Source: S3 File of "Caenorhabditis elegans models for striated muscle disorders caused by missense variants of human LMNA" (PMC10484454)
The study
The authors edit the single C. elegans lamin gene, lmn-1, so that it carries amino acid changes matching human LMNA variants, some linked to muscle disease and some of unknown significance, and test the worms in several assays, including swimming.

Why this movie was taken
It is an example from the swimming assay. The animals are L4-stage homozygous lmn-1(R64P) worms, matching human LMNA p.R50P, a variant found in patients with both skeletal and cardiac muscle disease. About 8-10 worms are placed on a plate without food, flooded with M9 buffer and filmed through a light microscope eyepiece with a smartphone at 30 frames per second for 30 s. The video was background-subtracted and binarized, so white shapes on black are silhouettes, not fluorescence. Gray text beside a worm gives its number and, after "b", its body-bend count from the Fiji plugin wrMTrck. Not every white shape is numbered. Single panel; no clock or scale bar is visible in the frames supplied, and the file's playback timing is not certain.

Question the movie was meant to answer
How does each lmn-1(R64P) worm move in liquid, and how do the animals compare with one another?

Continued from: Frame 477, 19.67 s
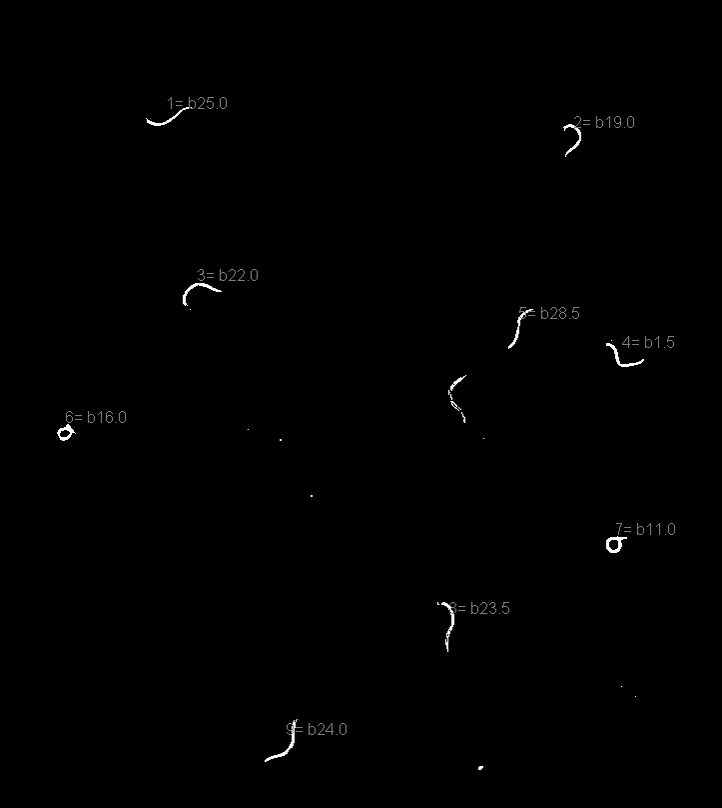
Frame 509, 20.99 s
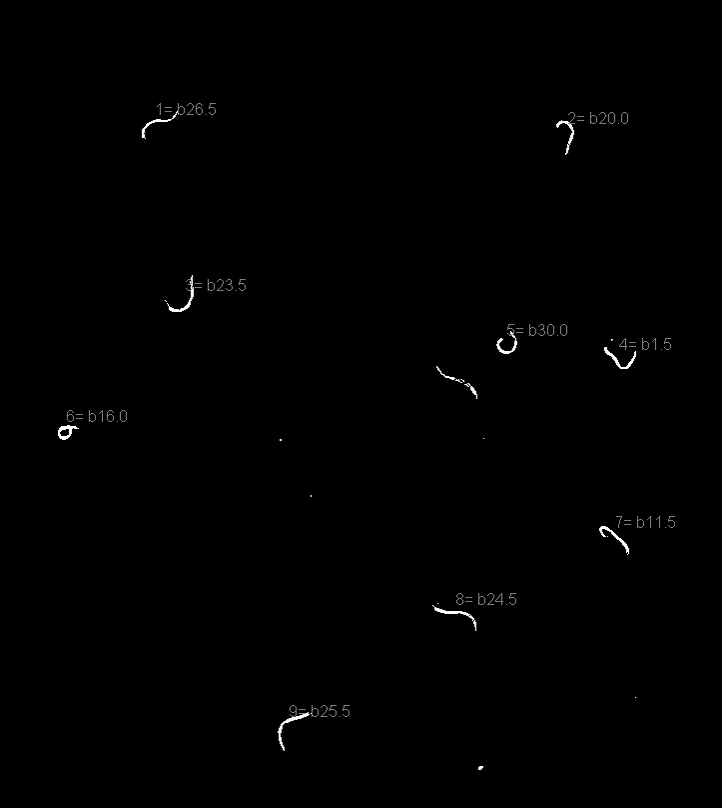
Worm 7's coil ends as a bend that has worked its way along the body, after about 2.5 s in a closed ring. The end that bent first projects, lengthens and straightens until the ring opens just after 19.83 s, and the worm is an open S by 20.12 s, with the old bend now confined to the opposite end. An opposite bend then builds at the leading end while the old one flattens, and by 20.79 s most of the body is nearly straight behind a hook. The count rises only 0.5. Slow travel of the bend, from delayed motor drive or inhibition that arrives late, fits this better than muscle that cannot relax, though slow relaxation is not excluded. A brief normal rest, which wild-type worms take in a bent posture (PMC7478975), could also contribute. The unnumbered worm opens its ring after only about 0.3 s, so what differs is how long the coil lasts.

Worm 6 remains in its ring at 16.0, now for about 2.3 s. Worm 4 changes slowly: one end straightens as another bend sharpens into a V, with the count still 1.5.

Worms 1, 3, 5 and 9 keep alternating, adding 1.5, about 1.1 per second; 2 and 8 add 1.0.

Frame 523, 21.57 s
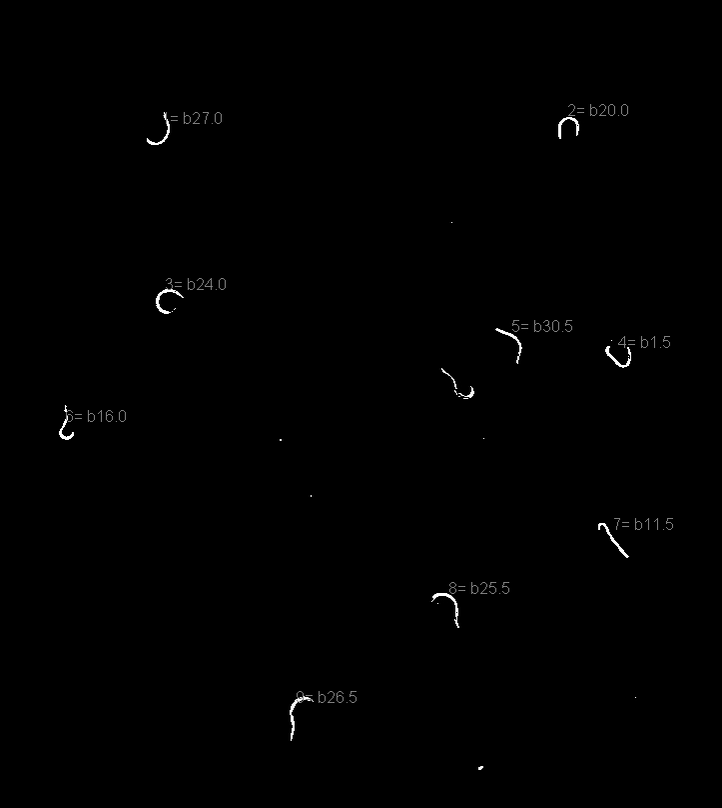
Worm 6's coil ends much as worm 7's did, after about 2.7 s in a closed ring. The end that bent first projects further from about 20.99 s, the loop loosens at 21.28 s, and the worm is an open hook by 21.49 s, with the bend now at its trailing end. Its main hook keeps the same side and the count stays 16.0. This again looks like a bend creeping along the body, so slow or late motor drive is a better guess than muscle locked in contraction. Elastic recoil of the cuticle probably helps the uncoiling, so opening need not mean the opposite muscle is driven.

Worm 7 begins to bend again at its free end: that end curves toward the same side as the hook at 21.1 to 21.2 s, then straightens by 21.49 s as the hook shrinks. The swing is shallow and slow, so restarting is only partial. Worm 4 slowly tightens its V into a U.

Worms 3 and 5 reverse deep bends within about 0.4 s, adding 0.5, as does worm 1. Worms 8 and 9 swing both ways and add 1.0. Worm 2 coils and partly reopens with no added count.

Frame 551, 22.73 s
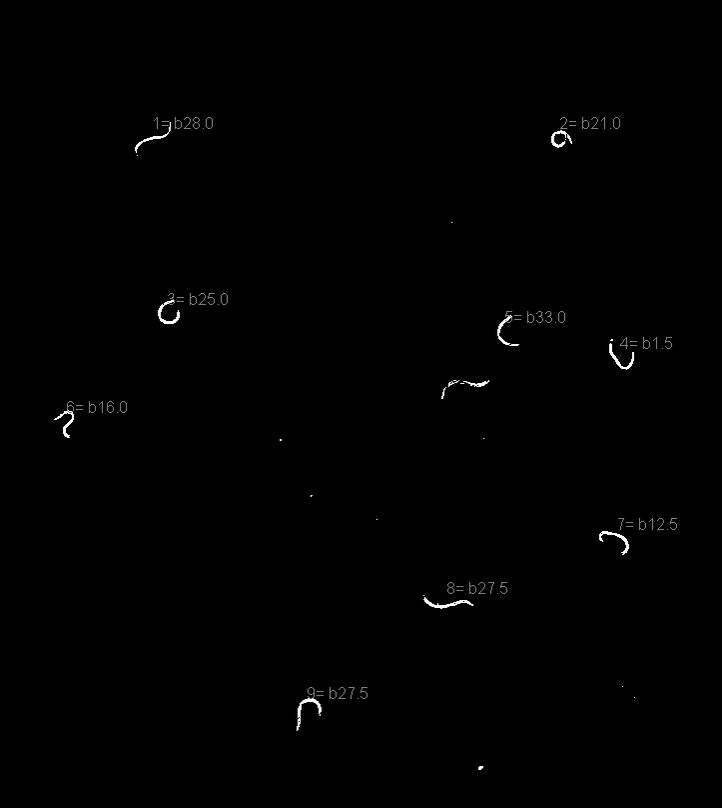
Worm 7's bends strengthen at one end of the body while the other end stays hooked, so its failure to alternate is partly regional. Its straighter end curves opposite to the hook by 21.78 s, then swings back to the hook's side by 22.52 s, adding 1.0. Muscle there follows alternating drive, while the hooked end may receive prolonged excitation or late inhibition; with head and tail unidentified, the direction of spread is uncertain.

Worm 6 is restarting slowly: an opposite bend grows at its other end and the old hook flattens into an S over about 1.2 s, yet the count stays 16.0. Worm 4 only loosens its U slightly.

Worm 5 gains 2.5, but its body changes sides clearly only three times, so 2.2 per second probably overstates its rhythm. Worm 8 adds 2.0; worms 1, 2, 3 and 9 add 1.0. Worm 2 completes a cycle before coiling again. The unnumbered worm opens its tight curl within about 0.2 s, so deep bending still permits quick relaxation.

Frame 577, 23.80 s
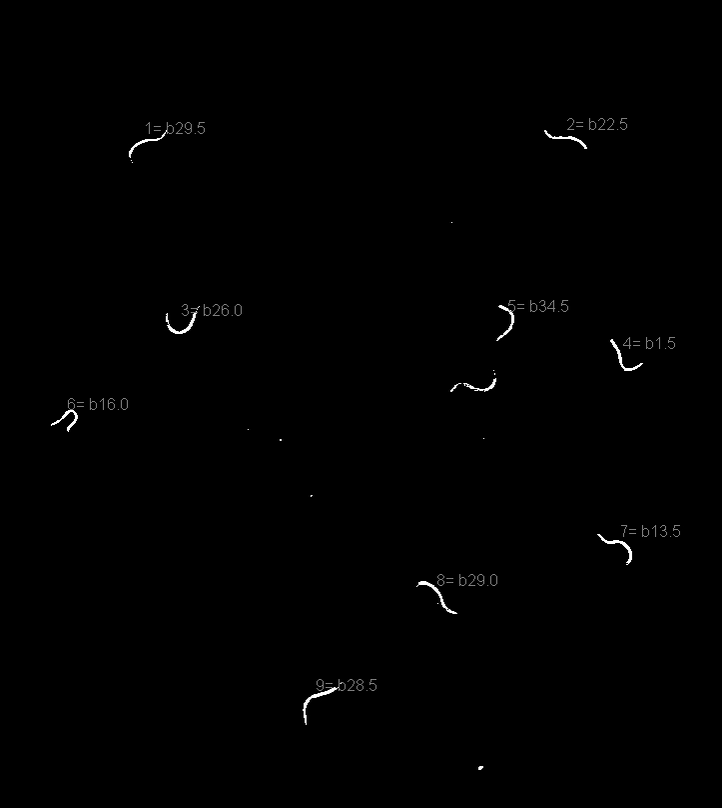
Worm 7's motor circuit is now driving both sides along most of its body, so the stubborn hook at one end was a temporary regional stall, not a fixed defect there. The hook opens by 23.10 s, a broad opposite bend forms by 23.43 s, and the first side contracts again by 23.80 s. This is about one full cycle, matching its gain of 1.0. Intermittent motor drive fits better than permanently damaged muscle.

Worm 6 stays slow: one bend of its S fades while the other sharpens into a hairpin, with the count still 16.0. This could be a slow wave leaving the body or a failed reversal. Worm 4 opens its U a little as one arm straightens and begins to curve the other way, again without a count.

Worm 8 changes sides about every 0.35 s and worm 5 about every 0.4 s, and worm 3 goes from loop to opposite arch in about 0.4 s. Worms 1, 2, 5 and 8 add 1.5, about 1.4 per second, and 3 and 9 add 1.0. Worm 2 uncoils promptly and resumes cycling.

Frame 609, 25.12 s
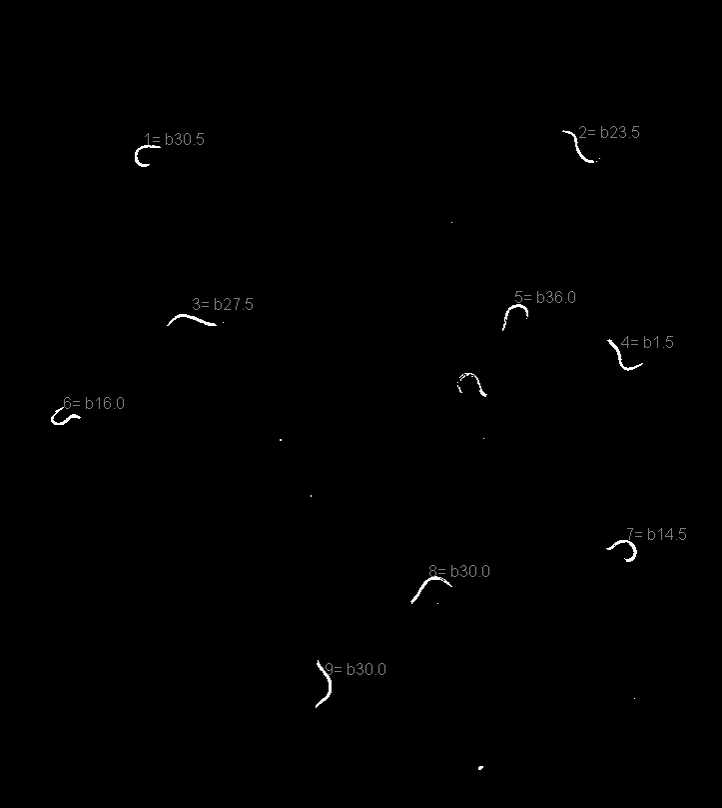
Worm 7's motor circuit keeps alternating for a second straight cycle: its bend deepens, straightens through a shallow S at 24.26 s, gives way to the opposite bend by 24.46 s, then returns by 24.92 s. It gains 1.0, matching worms 1, 2 and 8, so its earlier stalls probably reflect an intermittent drive rather than lost muscle.

Worm 6 is also passing on a bend, but slowly. An opposite bend grows at its free end from about 24.3 s and becomes a deep hook by 25.12 s, while the old hairpin shrinks at the other end. This favours the slow-wave explanation over a failed reversal, although the count stays 16.0.

The unnumbered worm, until now quick to release its coils, keeps an arch on one side for about 0.9 s, so it too can pause. Worm 4 holds its shape, with no sign of a new contraction.

Worms 3, 5 and 9 add 1.5, about 1.1 per second. Worm 5 briefly holds a curl before releasing it.

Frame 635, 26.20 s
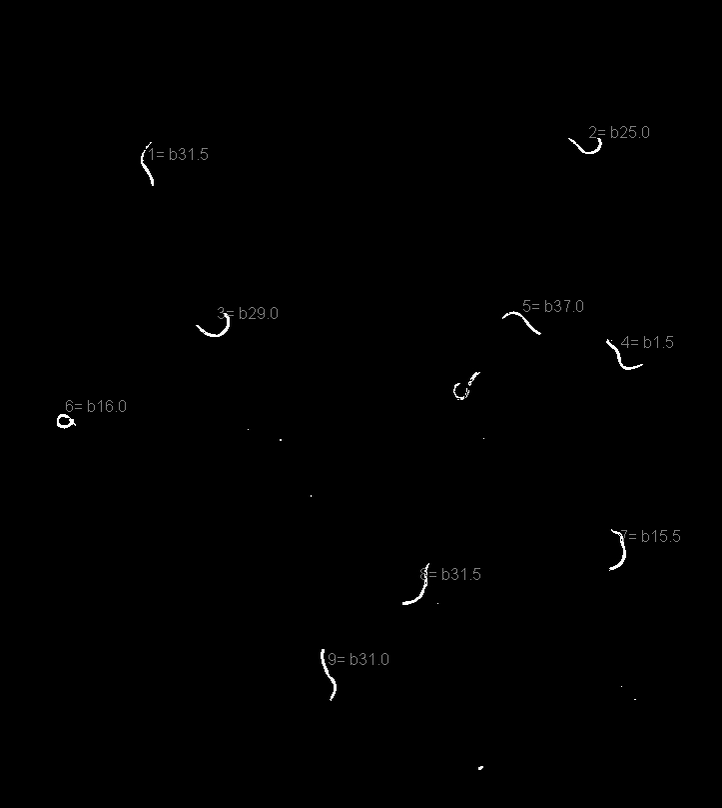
Worm 6's motor circuit sends a bend along the body, but it again tightens into a coil on the way. Its hook closes into a loop by 25.50 s and a tight ring by 25.66 s, still held at 26.20 s with the count at 16.0. This repeats its earlier sequence of S, hook and ring, and the crossing of the ring is again shifting as the end that bent first starts to project. The fault therefore looks like a recurring slow, over-deep bend, probably through slow spread of motor drive, prolonged excitation or late inhibition.

Worm 7 instead completes a third successive cycle, reversing by 25.83 s and returning by 26.20 s, which further supports intermittent drive over lost muscle function. The unnumbered worm's pause ends too: its arch gives way to an S by 25.66 s as an opposite bend appears at one end, then curls tightly.

Worm 4 does not visibly move. Worm 2 goes from a deep U to the opposite arch within 0.33 s. Worms 2, 3 and 8 add 1.5, about 1.4 per second; 1, 5, 7 and 9 add 1.0.

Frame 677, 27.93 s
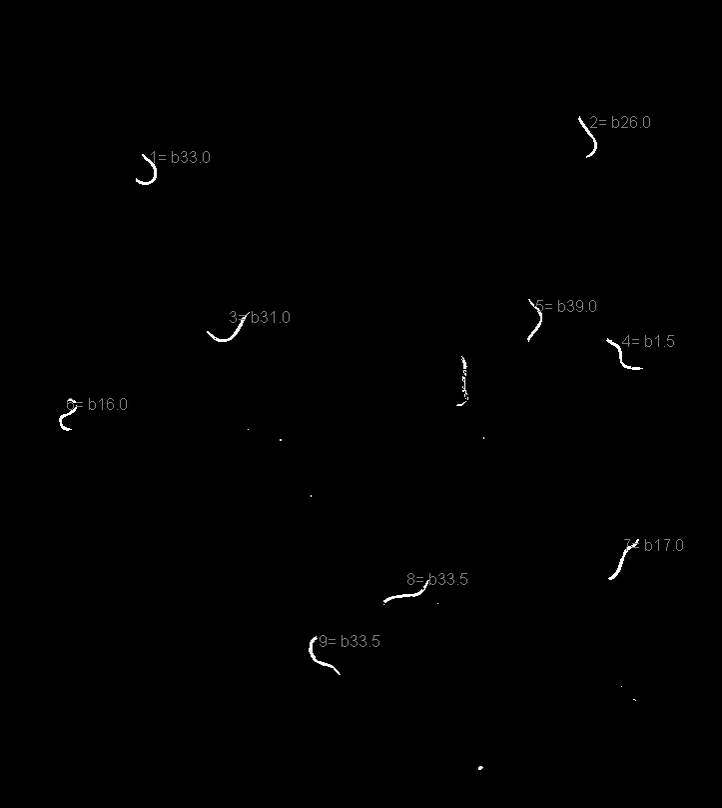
Worm 6's bend finally passes out of the coil, after about 1.6 s in a closed loop or ring, shorter than its previous hold of about 2.7 s. The end that bent first slides out of the ring, which opens just after 27.02 s; a hook remains by 27.36 s, and an opposite bend at that leading end makes an S by 27.93 s. The opening takes about as long as before. The new bend suggests the opposite muscle is now actively driven, rather than the cuticle simply recoiling. The count stays at 16.0, so the counter misses this switch as well.

The unnumbered worm holds a loop for about 0.6 s, longer than its usual 0.2 to 0.3 s, then opens within 0.3 s. Worm 2 coils fully but opens and curves the other way within 0.6 s. In both, contraction ends promptly once release begins.

Worm 7 keeps alternating, adding 1.5 despite a brief deep C. Worm 4 only sharpens its bends slightly. Worm 9 leads with 2.5, about 1.4 per second; worms 3, 5 and 8 add 2.0, worm 1 adds 1.5 and worm 2 adds 1.0.

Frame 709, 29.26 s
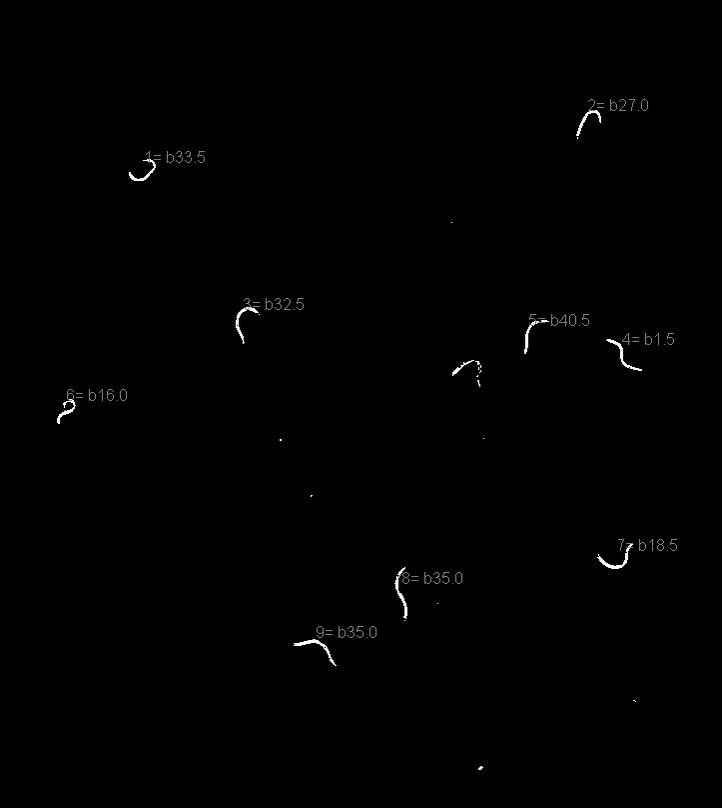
Worm 7's motor circuit now alternates at the pace of the steady swimmers: it swings fully to each side in turn and adds 1.5, matching worms 3, 5, 8 and 9 at about 1.1 per second. The unnumbered worm also swaps sides about every 0.45 s.

Worm 6's switch does not restore swimming. The newer bend of its S, at the leading end, tightens toward a loop while the older one flattens, with the count at 16.0, so the same slow, over-deep bend recurs. Worm 4 barely moves. Even worm 1 slows, coiling and then straightening only to curve again on its original side, for a gain of 0.5. Worm 2 opens a near-ring within 0.2 s and adds 1.0.

Counts now run from 40.5 in worm 5 to 1.5 in worm 4. Worms sharing R64P lamin thus range from rhythmic to nearly stalled, often with episodic failures. Intermittent motor control is a plausible cause, but without muscle or neuron recordings the affected tissue remains unknown.

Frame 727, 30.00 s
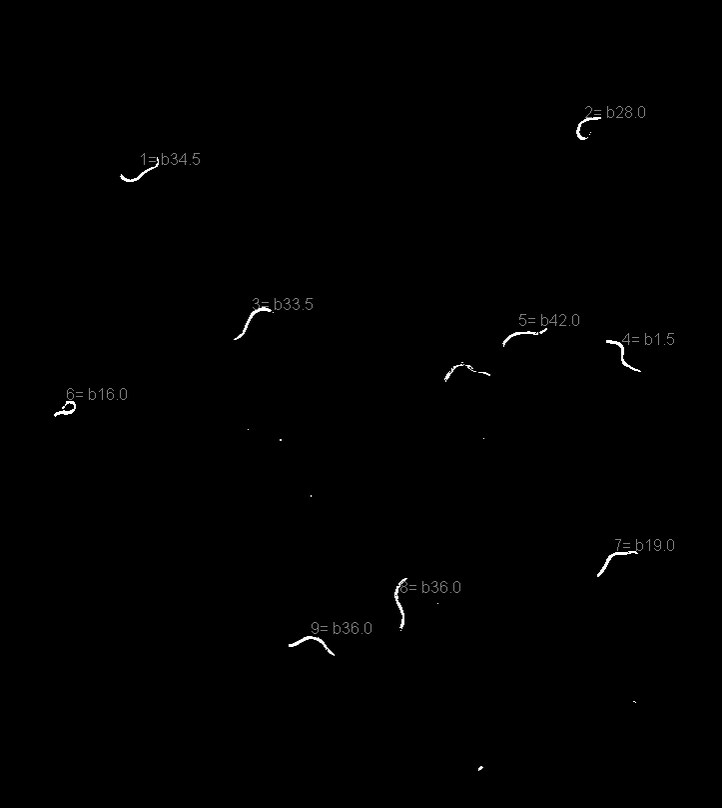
The steady swimmers' motor circuits finish the recording still in rhythm. Worms 8 and 9 bend fully to one side and back in about 0.7 s, the unnumbered worm does so in about 0.5 s, and worm 5 curls for about 0.25 s before opening into the opposite arch. Worm 7 changes sides once, and worm 2 straightens within 0.12 s before curling again, apparently toward its original side.

Worm 6 repeats its fault: its free end flattens while the loop stays closed, probably because the bend again spreads slowly or its excitation lasts too long. Worm 4 does not visibly move.

The counts end at 42.0 in worm 5, 33.5 to 36.0 in worms 1, 3, 8 and 9, 28.0 in 2, 19.0 in 7, 16.0 in 6 and 1.5 in 4. Each count corresponds to one full cycle, and most totals agree with the visible side changes to within about one, but worm 5 completes nearer 38 cycles. Even worm 5 therefore averages about 1.3 per second, below the roughly 2 per second usual for wild type, or about 1.6 if the frames were filmed at 30 per second and last only 24 s. Without a sure control, R64P cannot be named the cause.

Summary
Each worm swims by alternating dorsal and ventral contraction of its body-wall muscle, driven by excitatory and inhibitory motor neurons. In these lmn-1(R64P) animals, eight of nine numbered worms show this cycle by 1.90 s, so the circuit and muscle can work with the altered lamin, but reliability varies. Worm 5 cycles fastest, and worms 1, 3, 8 and 9 keep fairly steady time, with a full cycle about every 0.8 s. Worm 2 repeatedly coils, stalls and recovers. Worm 7 slows at about 5 s, is coiled from about 17.4 to 19.88 s, then restarts and alternates regularly from about 23 s. Worm 6 stalls from about 12.7 s, then passes slow bends that tighten into closed rings, held for about 2.7 s until 21.3 s and again for about 1.6 s until 27.0 s. Worm 4 holds a hook for over 6 s, then reverses very slowly. Slow spread of motor drive, lasting excitation or late inhibition probably explains many stalls, but no neuron or muscle activity was recorded.

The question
The movie answers this partly. It clearly shows how the animals differ: the 30.00 s counts are 42.0 for worm 5, 36.0 for worms 8 and 9, 34.5 for 1, 33.5 for 3, 28.0 for 2, 19.0 for 7, 16.0 for 6 and 1.5 for 4. One count is one full cycle; visible cycles agree within about one for most worms, but are nearer 38 in worm 5 and 13.5 in worm 6. The unnumbered tenth worm makes about 31. Rates run from about 1.3 to 0.05 per second if the file lasts 30 s, and a quarter higher if it was filmed at 30 frames per second. It cannot show that R64P causes slowing, or through which tissue, because no safe control is at hand. The companion movie labelled wild type ends at 0 to about 45, with one almost motionless worm and several stalls, whereas the one labelled L535P, described as the worst mutant, mostly ends at 46 to 63.5, with one worm at 17.5. That is the reverse of their titles, so a label swap is possible.

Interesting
1. Long closed coils set this movie apart: 2.5 s in worm 7, and 2.7 and about 1.7 s in worm 6, against no more than about 0.7 s in the movies labelled wild type and L535P. They are not frozen: the end that bent first slowly emerges before the ring opens, so the bend seems to creep along the body. This suggests slow spread of motor drive or late inhibition; moderate confidence, since only two animals do it, and wild-type worms also pause in bent postures (PMC7478975). Calcium imaging of muscle and GABAergic neurons during coils could test it.

2. Failure is reversible in worm 7: it gains only about 0.5 from 14.3 to 21 s, but 5.5 from 23.8 to 30 s. Swimming can thus recover without repair of the lamin change, perhaps through switching of motor state. The recovery is clear, its cause a guess. Longer recordings with controls, and tissue-specific wild-type lmn-1 rescue, could separate neuron from muscle.

3. The count and the movement can disagree. Worm 6 gains 2.0 by 17.07 s with its arch barely changed, then stays at 16.0 through visible reversals, and worm 1 gains 2.5 between 9.50 and 10.66 s while its body completes only 1.5 cycles. Slow waves are missed and small posture changes are sometimes counted; high confidence in the mismatch. Midline curvature tracking with manual scoring would extend this check.

